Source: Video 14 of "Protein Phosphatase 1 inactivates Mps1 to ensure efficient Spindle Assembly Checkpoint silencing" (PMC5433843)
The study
The authors use cultured Drosophila S2 cells, fly neuroblasts and purified proteins to ask how the checkpoint kinase Mps1 and the phosphatase PP1 are regulated during mitosis. Earlier work had reported that the kinase CDK1, whose partner is cyclin B, can repress PP1.

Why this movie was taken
To follow cyclin B in a living cell through an unperturbed mitosis, with no drug or RNAi treatment mentioned. The S2 cells express EGFP-Cyclin B (green) and mCherry-α-Tubulin (red, microtubules). Each frame is a maximal intensity projection from a spinning disk confocal microscope, one every 30 s. The top panel is the two-colour merge; the bottom panel is an unlabelled inverted grey image that appears to be the EGFP-Cyclin B channel alone (darker means more signal). The printed clock runs from 0.0 to 52.5 min; the caption sets time 0 at nuclear envelope breakdown. No scale bar is given.

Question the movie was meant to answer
How do the level and distribution of cyclin B behave over the course of mitosis, and how does this relate in time to the stages of division?

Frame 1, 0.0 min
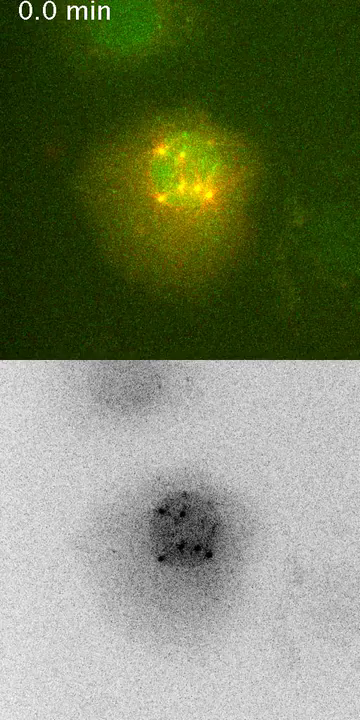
Cyclin B is the activating partner of CDK1, and its abundance and location help set when and where the kinase drives mitosis. It normally accumulates before division, enters the nucleus around mitotic entry and, once the spindle checkpoint is satisfied, is ubiquitinated by APC/C-Cdc20 and destroyed, allowing chromosomes to separate and the cell to exit. Unattached kinetochores hold that step back through Mps1 signalling, which PP1 opposes. Because CDK1 can repress PP1, the timing of cyclin B loss could decide when the phosphatase is released. This untreated S2 cell gives the normal timetable.

The cell is at nuclear envelope breakdown, the defined time zero. EGFP-Cyclin B is still concentrated in a rounded nuclear region above a weaker cytoplasmic pool, so it has entered the nucleus but has not yet mixed through the cell; the envelope's permeability barrier has probably only just begun to fail. At least six compact cyclin B foci lie in or around this region, and the brightest coincide with tubulin foci. These are probably centrosomes or other microtubule-organizing centres, since S2 cells often carry more than two, although kinetochores could contribute some of the weaker spots. No bipolar spindle has formed yet.

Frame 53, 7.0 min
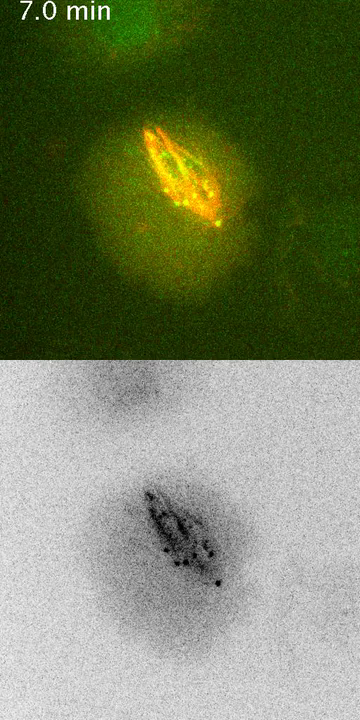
The cell has moved into prometaphase, gathering scattered microtubule-organizing centres into one roughly bipolar spindle while keeping cyclin B high. Microtubules bridge the foci within about 1–2 min. By 3.5 min a spindle has formed with an extra side pole, which is drawn in against the spindle flank by 5.5 min. Minus-end motors such as Ncd and dynein, which cluster surplus centrosomes in other fly cells, probably do this. Clustering is still imperfect: one end is split into two tips at 7 min.

The rounded nuclear pool of cyclin B disperses over the first few minutes, leaving a fairly even cytoplasmic haze, as expected once the nuclear barrier is lost. The remaining cyclin B is enriched on the spindle. A bright focus at one pole supports a centrosomal identity, but foci and patches within the spindle could be unclustered centrosomes, kinetochores or chromatin. No abrupt loss of cyclin B is visible, consistent with the checkpoint still restraining APC/C and CDK1 staying active.

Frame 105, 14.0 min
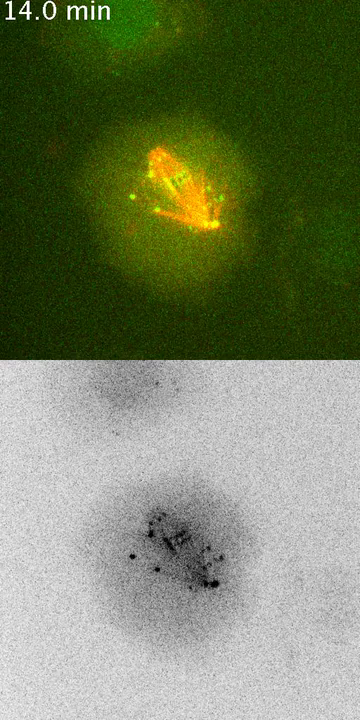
The cell stays in prometaphase, passing surplus organizers from one spindle end toward the other while chromosomes are still being sorted. The two tips at one end converge into a single, blunt pole by about 9.5–10.5 min, yet this end still lacks a bright cyclin B focus. At the other end, where such foci crowd, one sits just off the microtubules at 9 min, then lies against its neighbours by 14 min. This loose tethering suits a centrosome being recaptured by the motors that gather microtubule minus ends. Three more bright foci leave the spindle flank one after another from about 9 min, mostly at the tips of microtubule bundles, and travel toward the opposite end. The first reaches that end's flank by about 13.5 min; at 14 min the second is isolated in the cytoplasm and the third still caps a bundle. These are probably stray centrosomes, but a capped bundle could instead end on an unaligned kinetochore. A fainter pair of foci beside the single-tip pole at about 8.5–12 min, with little tubulin, better fits sister kinetochores of a polar chromosome.

Within the spindle, cyclin B streaks condense into a smaller central cluster, perhaps marking kinetochores or chromatin approaching alignment. The spindle also becomes about 15% shorter, although tilt could foreshorten it in projection. Cytoplasmic cyclin B persists without a clear drop and no chromosome separation is evident, so APC/C-Cdc20 is probably still restrained.

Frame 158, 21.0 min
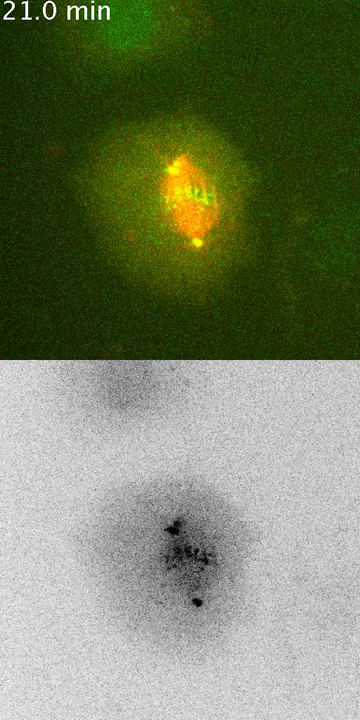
The cell completes most of its centrosome clustering and gathers most of its chromosomes at the spindle equator, although some probably remain near one pole. The two stray foci, including the one that capped a bundle at 14 min, reach the spindle flank by 16 min beside the one that arrived earlier, and together they draw it out into a side pole. That pole slides poleward and compacts into one bright cyclin B focus by 18.5 min, reaching the nearby spindle end by about 19.5–20 min. This favours centrosomes over kinetochores for these foci, probably hauled in by minus-end motors. The pole remains uneven at 21 min, with weaker foci beside it that could be unclustered centrosomes or kinetochores of polar chromosomes.

Foci on the opposite flank behave differently: they sit at the ends of microtubules from the other pole, then draw into the spindle middle at about 18.5–21 min. They are probably kinetochores of late-aligning chromosomes, because they join a band of foci across the equator. In human cells, cyclin B is recruited to unattached kinetochores through Mad1 (PMC6446853). Its persistence here, with no clear cytoplasmic loss, suggests that CDK1 remains active and the checkpoint is not yet fully silenced.

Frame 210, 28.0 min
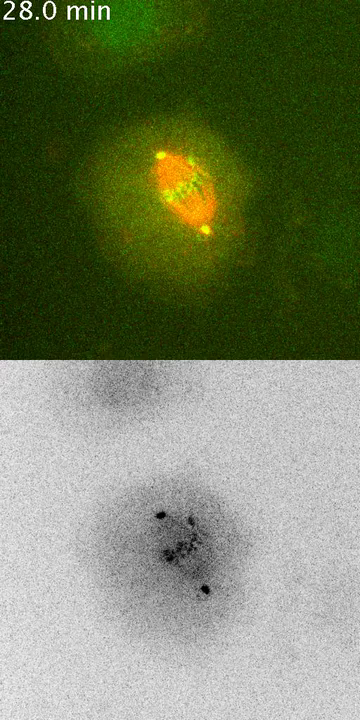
The cell is still in late prometaphase, finishing chromosome congression with cyclin B retained. A small pair of cyclin B foci lies beside the uneven pole at about 21.5 min, outside the adjoining spindle flank by 23.5 min, and appears to join the equatorial band by 25.5 min. Another pair emerges beside the same pole at 25.5–26.5 min, then sits partway along the opposite flank by 28 min. Their weak tubulin signal, paired form and apparent movement toward the equator suggest sister kinetochores of chromosomes leaving the pole region, probably carried by plus-end motors such as the fly CENP-E homologue.

As they depart, the pole resolves into one compact focus, giving a cleanly bipolar spindle whose poles move about 15% farther apart by 27 min and which swings modestly between 26.5 and 28 min. Equatorial foci persist and cytoplasmic cyclin B shows no clear fall. A straggling chromosome could still sustain Mps1 signalling, keeping APC/C-Cdc20 restrained and CDK1 active.

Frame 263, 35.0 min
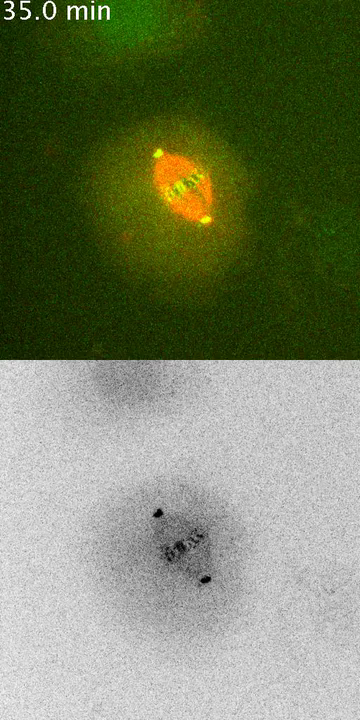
The cell completes congression, holds a metaphase plate with its sister chromatids still together, and begins to lose cyclin B. The last straggler, on the spindle flank at 28 min, merges with the equatorial cyclin B foci by about 29–30 min. By 31.5 min they form a compact band across the spindle, and no later straggler is evident. Gaps in tubulin between the foci are probably unlabelled chromosomes, and some foci seem to lie on both sides of them, as bioriented sister kinetochores would. The poles draw about 7% closer by 30 min and then hold, perhaps as forces balance across the aligned plate, although spindle tilt could contribute.

Cyclin B remains strong at both centrosomes and detectable at the plate. The cytoplasmic and diffuse spindle pools, however, start a steady fall at about 32 min, roughly two minutes after the last straggler joins the plate, and lose about 15% between 31 and 35 min. The neighbouring cell loses only about 5% over the same time, so bleaching explains little of it. This is probably the start of APC/C-Cdc20-driven destruction as the final kinetochores attach and Mps1 signalling fades. Most cyclin B is still present and there is no anaphase, so CDK1 probably remains active.

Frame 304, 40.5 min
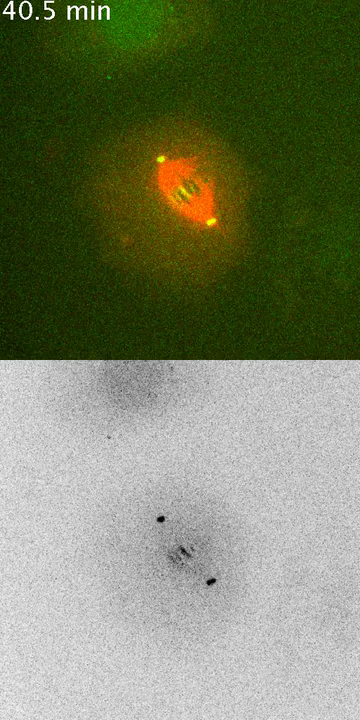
The cell is now destroying cyclin B while its chromosomes are still held at the metaphase plate. The cytoplasmic and diffuse spindle pools of EGFP-Cyclin B fall steadily, from about three quarters of their earlier level at 35 min to 40–45% at 40.5 min, while the neighbouring cell keeps nearly all its signal. That makes bleaching a poor explanation. The checkpoint has probably been largely silenced, freeing APC/C-Cdc20 to ubiquitinate cyclin B.

The loss looks uneven. Plate foci weaken and drop out, leaving a few short streaks along the spindle axis by 40.5 min, whereas both centrosomes stay intense, though display saturation could hide a partial fall there. In fly syncytial embryos, by contrast, cyclin B disappearance starts at the centrosomes, but in other S2 cells the centrosomal pool was also the most resistant (PMC6706241). Spindle length is almost unchanged and no sister separation is visible, so the decline precedes anaphase. CDK1 activity is probably falling, which could begin to relieve PP1 and help it oppose Mps1 signalling, but neither enzyme is reported here.

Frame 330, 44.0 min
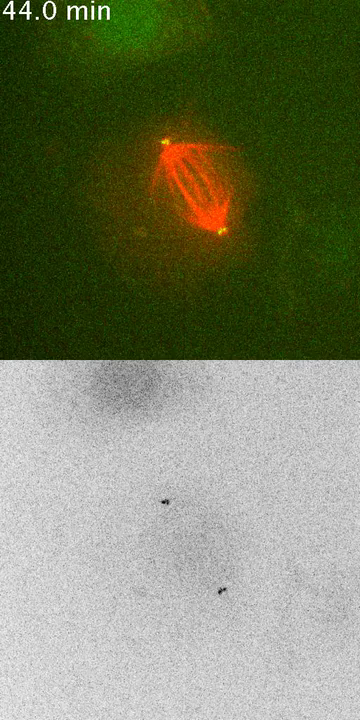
The cell enters anaphase with cyclin B destruction well advanced but not finished. About a third of the diffuse cyclin B pool remains at 41.5 min and little more than a tenth at 44 min. The poles barely move until about 41.5 min, then separate faster, lengthening the spindle by about a third by 44 min. This is anaphase B-like elongation, probably driven by kinesin-5 (KLP61F) sliding antiparallel microtubules. In fly embryos, cyclin B loss helps trigger it by suppressing minus-end depolymerization; S2 cells suppress poleward flux only partly (PMC3080273). Chromosomes are unlabelled, but the central tubulin gaps stretch and open into long bundles from about 42 min, so sisters have probably separated.

The plate streaks of cyclin B fade in place by about 43–43.5 min without visibly splitting toward the poles, so some may have been spindle- or centromere-associated rather than paired kinetochores. Centrosomal cyclin B falls last: both foci shrink and resolve into doublets. These could be disengaging centrioles, or separate centrosomes clustered into each pole earlier. Longer microtubule bundles fan from one pole, fitting reduced CDK1 activity. Falling CDK1 should favour PP1 activity and limit checkpoint re-engagement, though neither is measured here; in other S2 cells, residual cyclin B keeps some CDK1 active during anaphase (PMC6706241).

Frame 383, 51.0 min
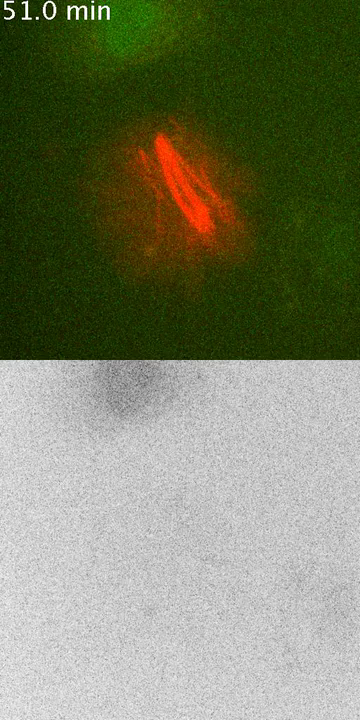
The cell finishes anaphase and enters telophase-like reorganization as its last visible cyclin B disappears. Centrosomal cyclin B dims steadily from 44 min, is barely detectable at 47.5 min and is gone by about 48.5 min, while the neighbouring cell retains its signal. Centrosomes are therefore the last visible reservoir, perhaps because cyclin B there is less accessible to APC/C-Cdc20.

The poles separate by roughly another quarter, then stop by about 47.5 min. Meanwhile, interpolar microtubules gather into a dense central bundle, probably crosslinked by Feo (fly PRC1) and centralspindlin, which low CDK1 and phosphatase activity favour. The bundle detaches from the centrosomes, leaving gaps probably occupied by chromatin or re-forming nuclei. Centrosomal tubulin weakens and the bundle loosens by 51 min, as expected when mitotic nucleation shuts down. Some microtubules reach toward the equatorial cortex, where they could help position a furrow, but no clear ingression is visible, so cytokinesis is unconfirmed.

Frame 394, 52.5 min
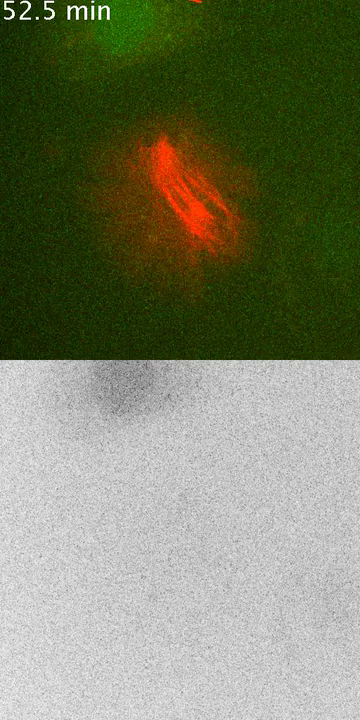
The cell keeps remodelling its central spindle after mitotic exit, with no visible return of cyclin B. The dense interpolar bundle splays at its midpoint into several thinner strands by 52–52.5 min, while its two ends stay tubulin-rich and become frayed. This probably reflects microtubule turnover and regrouping into smaller antiparallel bundles. Tubulin-rich ends could also mean new microtubule growth on each side of the midzone. A bundle on one flank becomes more distinct by 52 min, but no furrow pinches the spindle, so the movie ends with cytokinesis still unconfirmed.

Cyclin B stays at background here while the neighbouring cell keeps its signal, as expected if APC/C remains active, probably now with its Cdh1 homologue Fzr. Across the movie, cyclin B stays high through congression, falls during metaphase, and leaves the centrosomes only after anaphase begins. That order would let CDK1 repression of PP1 ease before or around sister separation, although neither activity was measured.

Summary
Cyclin B activates CDK1 to drive mitosis. Known checkpoint signalling through Mps1 restrains APC/C-Cdc20 until kinetochores attach; cyclin B destruction then permits exit. At nuclear envelope breakdown (0 min), this cell held cyclin B in a nuclear pool and in compact foci, several with tubulin. The nuclear pool dispersed within minutes. Microtubules built a spindle by 3.5 min. Stray foci, probably surplus centrosomes, left one end from about 9 min and were gathered into the opposite pole by about 19.5–20 min. Probable chromosome stragglers joined the equator by about 30 min, forming a compact plate by 31.5 min.

Cytoplasmic and diffuse spindle cyclin B began a steady fall at about 32 min, reaching about three quarters of its earlier level at 35 min and 40–45% at 40.5 min, with the plate still intact. The spindle elongated rapidly from about 41.5 min, and its central gaps opened from about 42 min, so anaphase probably began then. Plate cyclin B disappeared by about 43–43.5 min and centrosomal cyclin B by about 48.5 min. Interpolar microtubules bundled, then splayed by 52.5 min. Cytokinesis was not seen.

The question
The movie answers clearly for the order of events in this one cell, but only partly for amounts and mechanism. Cyclin B moves from the nucleus (0 min) to centrosomes, spindle and probable kinetochores (14 min), and stays high until the plate forms. Its diffuse pools then fall from about 32 min, some nine to ten minutes before spindle elongation. About a third of that pool is left as anaphase begins (41.5 min); mainly centrosomal doublets stand out at 44 min, and none is visible by 48.5 min. The neighbour's retained signal argues against bleaching. Chromosomes are unlabelled, so anaphase onset is inferred from microtubules. APC/C, CDK1, Mps1 and PP1 activities are unmeasured; this timing permits, but does not show, PP1 release.

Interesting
1. Centrosomes keep cyclin B longest, bright at 44 min and lost by about 48.5 min, as reported in other S2 cells but not in fly embryos (PMC6706241). They may shelter it from APC/C or keep CDK1 active locally. The order is fairly certain, although saturation could hide early loss; the cause is not. Test with unsaturated imaging, photobleaching recovery, non-degradable cyclin B and a centrosomal CDK1 sensor.

2. Plate cyclin B foci persist after alignment, then fade by about 43–43.5 min without visibly splitting poleward. Cyclin B may remain on attached kinetochores or at centromeres; in this study's EGFP-Mps1 cell, Mps1 also stays in paired plate rows after alignment and dims before anaphase. Confidence in the fading is moderate and in location low. Test by co-imaging CID, Ndc80 and Mad1.

3. Scattered foci merge into two poles by about 20 min, congression finishes about ten minutes later, and cyclin B starts to fall about two minutes after that. Centrosome clustering could therefore delay checkpoint silencing. Clustering is fairly certain; the delay is speculative from one cell. Test by counting centrioles, labelling kinetochores, depleting Ncd, and comparing timing in cells with two or more centrosomes, with and without Mad2.

